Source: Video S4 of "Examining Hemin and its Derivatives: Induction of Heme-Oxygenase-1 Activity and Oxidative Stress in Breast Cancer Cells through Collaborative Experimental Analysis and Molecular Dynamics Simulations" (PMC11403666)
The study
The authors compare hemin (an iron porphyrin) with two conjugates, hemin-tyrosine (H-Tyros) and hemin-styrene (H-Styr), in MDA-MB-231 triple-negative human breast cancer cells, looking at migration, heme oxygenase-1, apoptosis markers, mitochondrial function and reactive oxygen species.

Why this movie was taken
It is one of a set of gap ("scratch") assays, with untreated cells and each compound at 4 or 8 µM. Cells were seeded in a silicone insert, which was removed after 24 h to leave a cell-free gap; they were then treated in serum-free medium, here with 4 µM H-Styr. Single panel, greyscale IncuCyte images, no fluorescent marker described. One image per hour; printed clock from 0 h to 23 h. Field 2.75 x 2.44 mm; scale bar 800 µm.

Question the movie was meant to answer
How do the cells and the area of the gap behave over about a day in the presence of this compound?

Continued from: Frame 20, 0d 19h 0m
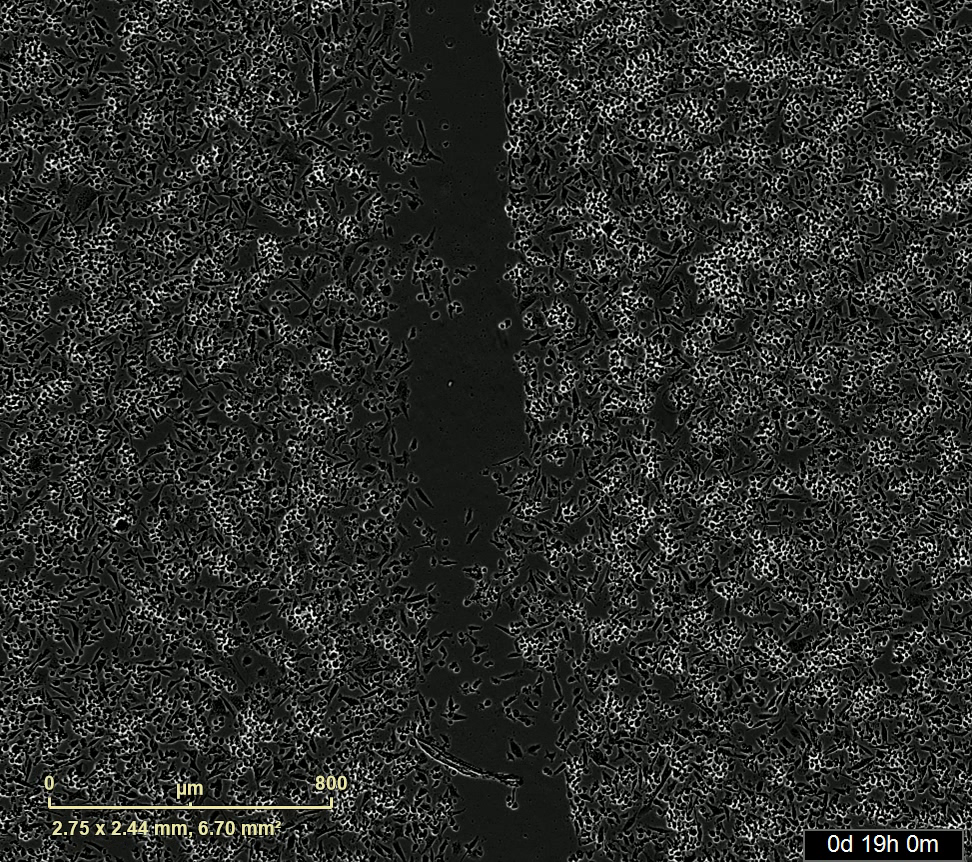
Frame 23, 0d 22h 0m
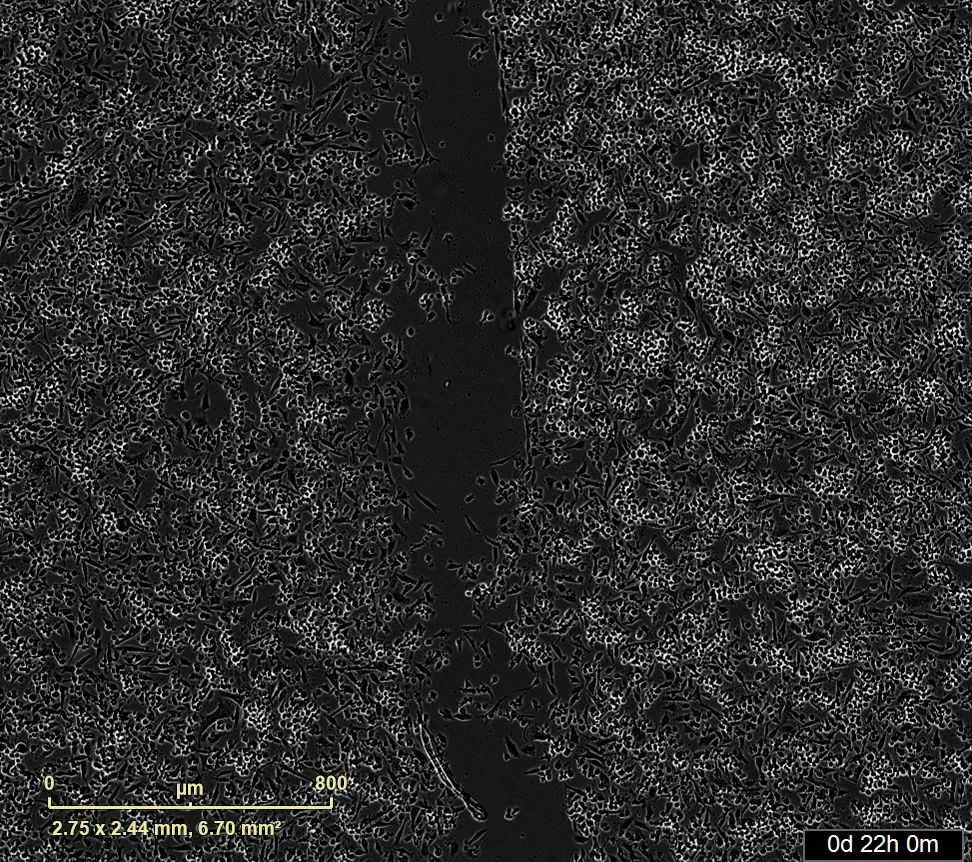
The cells continue to exchange places, with only slight further entry, and the wide middle stretch is still roughly 315 µm across at 22 h. In the lower half, elongated cells again line up into a thin, broken chain between the two sides, so contacts there form and dissolve without drawing the margins together. The group inside the gap loosens further, with individual cells extending outward. A rounded pair just off the right-hand edge since 19 h shifts about 40 µm further into the gap, by crawling or by drifting while loosely held.

The case for a physical edge left by the insert is now stronger. A fine straight line runs along the right-hand margin, even beside bare patches where compact cells have withdrawn, so it is probably residue or a deposited matrix ridge. The long strand low in the gap swings by roughly 140 µm at its free end, mostly after 21 h, as it has swung to and fro before; it is probably a fibre or peeled residue moved by fluid or tugged by cells, not a cell.

Behind the left margin, a bare patch has opened by 20 h while its centre is still empty. A rounded cell lies inside it at 21 h, and a spindle-shaped cell and a small rounded one at 22 h. The neighbours therefore parted before any cell stood alone there, consistent with contraction or crawling away, and the newly free space was then occupied by cells able to spread.

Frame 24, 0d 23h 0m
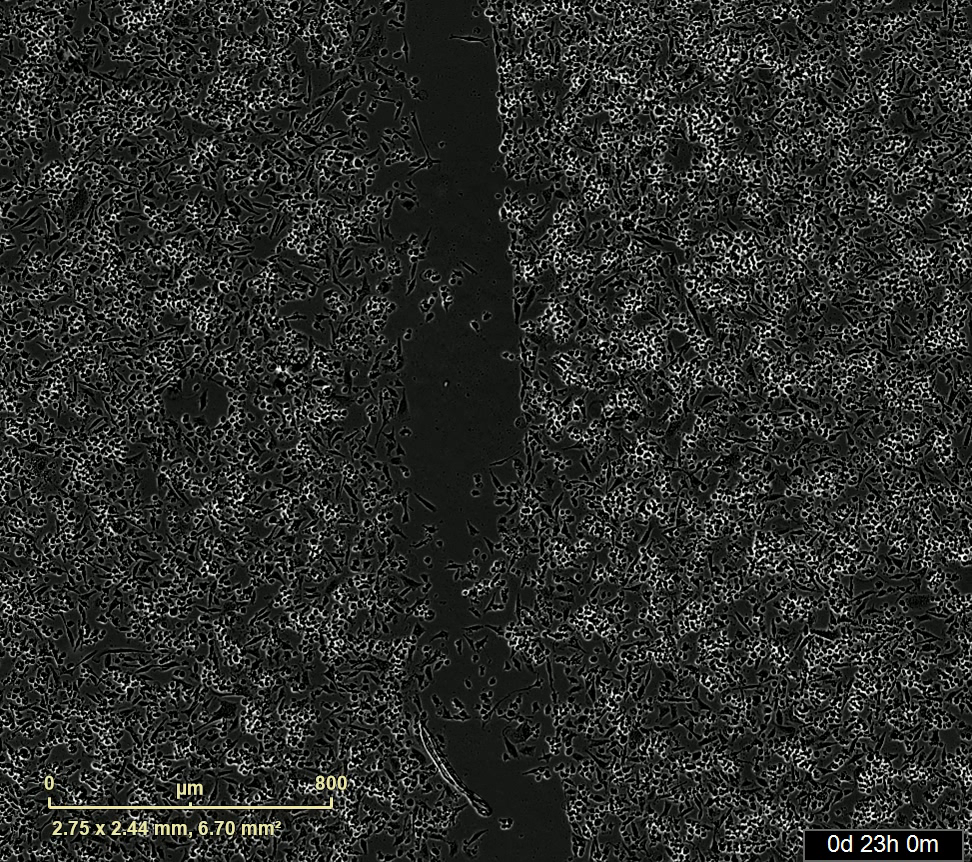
The cells end the day motile and attached, but still without coordinated closure: the wide middle stretch remains roughly 315 µm across at 23 h, much as it was at 16 h. Within the right-hand population, a large compact clump divides: its upper part tightens into a dense, round mass while its lower part loosens into smaller groups with spindle-shaped cells between them, and a few long cells beside it barely move. Cells there are probably pulling together in one place and giving way in another, though loosely held round cells could also have shifted.

The group inside the gap thins and stands further apart from the left margin, and the broken lower chain gains no lasting continuity. Thin cells still project from both margins without followers, as expected of weakly cohesive cells. The bare patch behind the left margin persists, with the same spindle-shaped cell and small rounded cell inside it, so the surrounding cells do not quickly refill it.

Incomplete closure therefore reflects undirected movement and probably an insert boundary more than immobility or mass detachment. Untreated cells also leave their gap open at 23 h, having covered a similar share of it, so this field gives no sign that H-Styr held the cells back.

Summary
MDA-MB-231 cells probably crawl here by actin-driven protrusion, integrin grip and rear contraction; weak contacts would favour individual movement, as known from other work. At 0 h most cells are compact, facing each other across a gap roughly 400 µm wide in its middle stretch and about 280 µm at its narrowest. Over the first hours many spread into spindles. The middle then narrows at roughly 5 µm per hour, to about 335 µm by 11 h and 325 µm by 13 h, almost entirely from the left, while the right margin there holds still. Lower down the right-hand population does advance, by roughly 80–120 µm, much of it between 5 and 9 h. A right-hand bulge at 9 h mostly draws back by 10 h. Single cells accumulate in the lower gap throughout, forming temporary chains, and entry nearly levels off after about 16 h. Behind the margins, clumps form and break up and bare patches open and fill throughout, so motility persists but probably lacks shared direction. From other work, these cells move at a median of about 34 µm per hour in serum and swap places with neighbours (PMC4049640), far faster than these margins travel.

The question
The movie shows the behaviour and the gap area: the cells stay largely attached, spread and move, but the gap remains open at 23 h. The wide middle loses about 20% of its width, mostly before 13 h (compare 0, 7, 13 and 23 h). Cell cover over the original gap rises from about 10% to 24% at 11 h, 28% at 16 h and 30% at 23 h, with the lower half gaining most. Widespread detachment is absent, which argues against gross toxicity, but subtler death cannot be judged.

The untreated movie of the same set behaves much alike: a lag of about 3 h, slow closure from the left, straight margins, and cover of the original gap rising from about 8% to 27%. The movie listed as 4 µM hemin gains less, from about 7% to 17%. So this field shows no clear slowing by H-Styr. The comparison is weak: there is one field per condition, this gap began narrower than the untreated one (about 330 against 430 µm on average) with a group of cells already inside it, and in absolute area the untreated cells cover somewhat more (0.17 against 0.13 mm²). The treatment identity is also not fully certain.

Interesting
Both margins become straight, with elongated cells lying along them and a fine line on the right. Untreated margins do the same, so the assay and not the compound probably causes it. Insert residue or a matrix ridge may guide or hold cells; I am fairly confident on the right, less so on the left, where the cells first advanced about 75 µm. Staining for fibronectin and comparing with a scratched gap would test this.

Compact clumps coexist with spindle cells throughout, in untreated wells too, so H-Styr is not needed for them. They may be weakly adherent, crowded or stressed by serum removal; I am unsure which. Viability and caspase dyes, paxillin staining, a matrix coating and added serum would separate these.

By 20 h a bare patch opens behind the left margin, and only afterwards do isolated cells appear inside it, from 21 h to 23 h. This order argues against a lone cell repelling its neighbours; they may have contracted, crawled away or detached locally. Imaging every few minutes with labelled nuclei, with and without a myosin inhibitor, would show whether cells leave or retract, and whether this needs contractility.

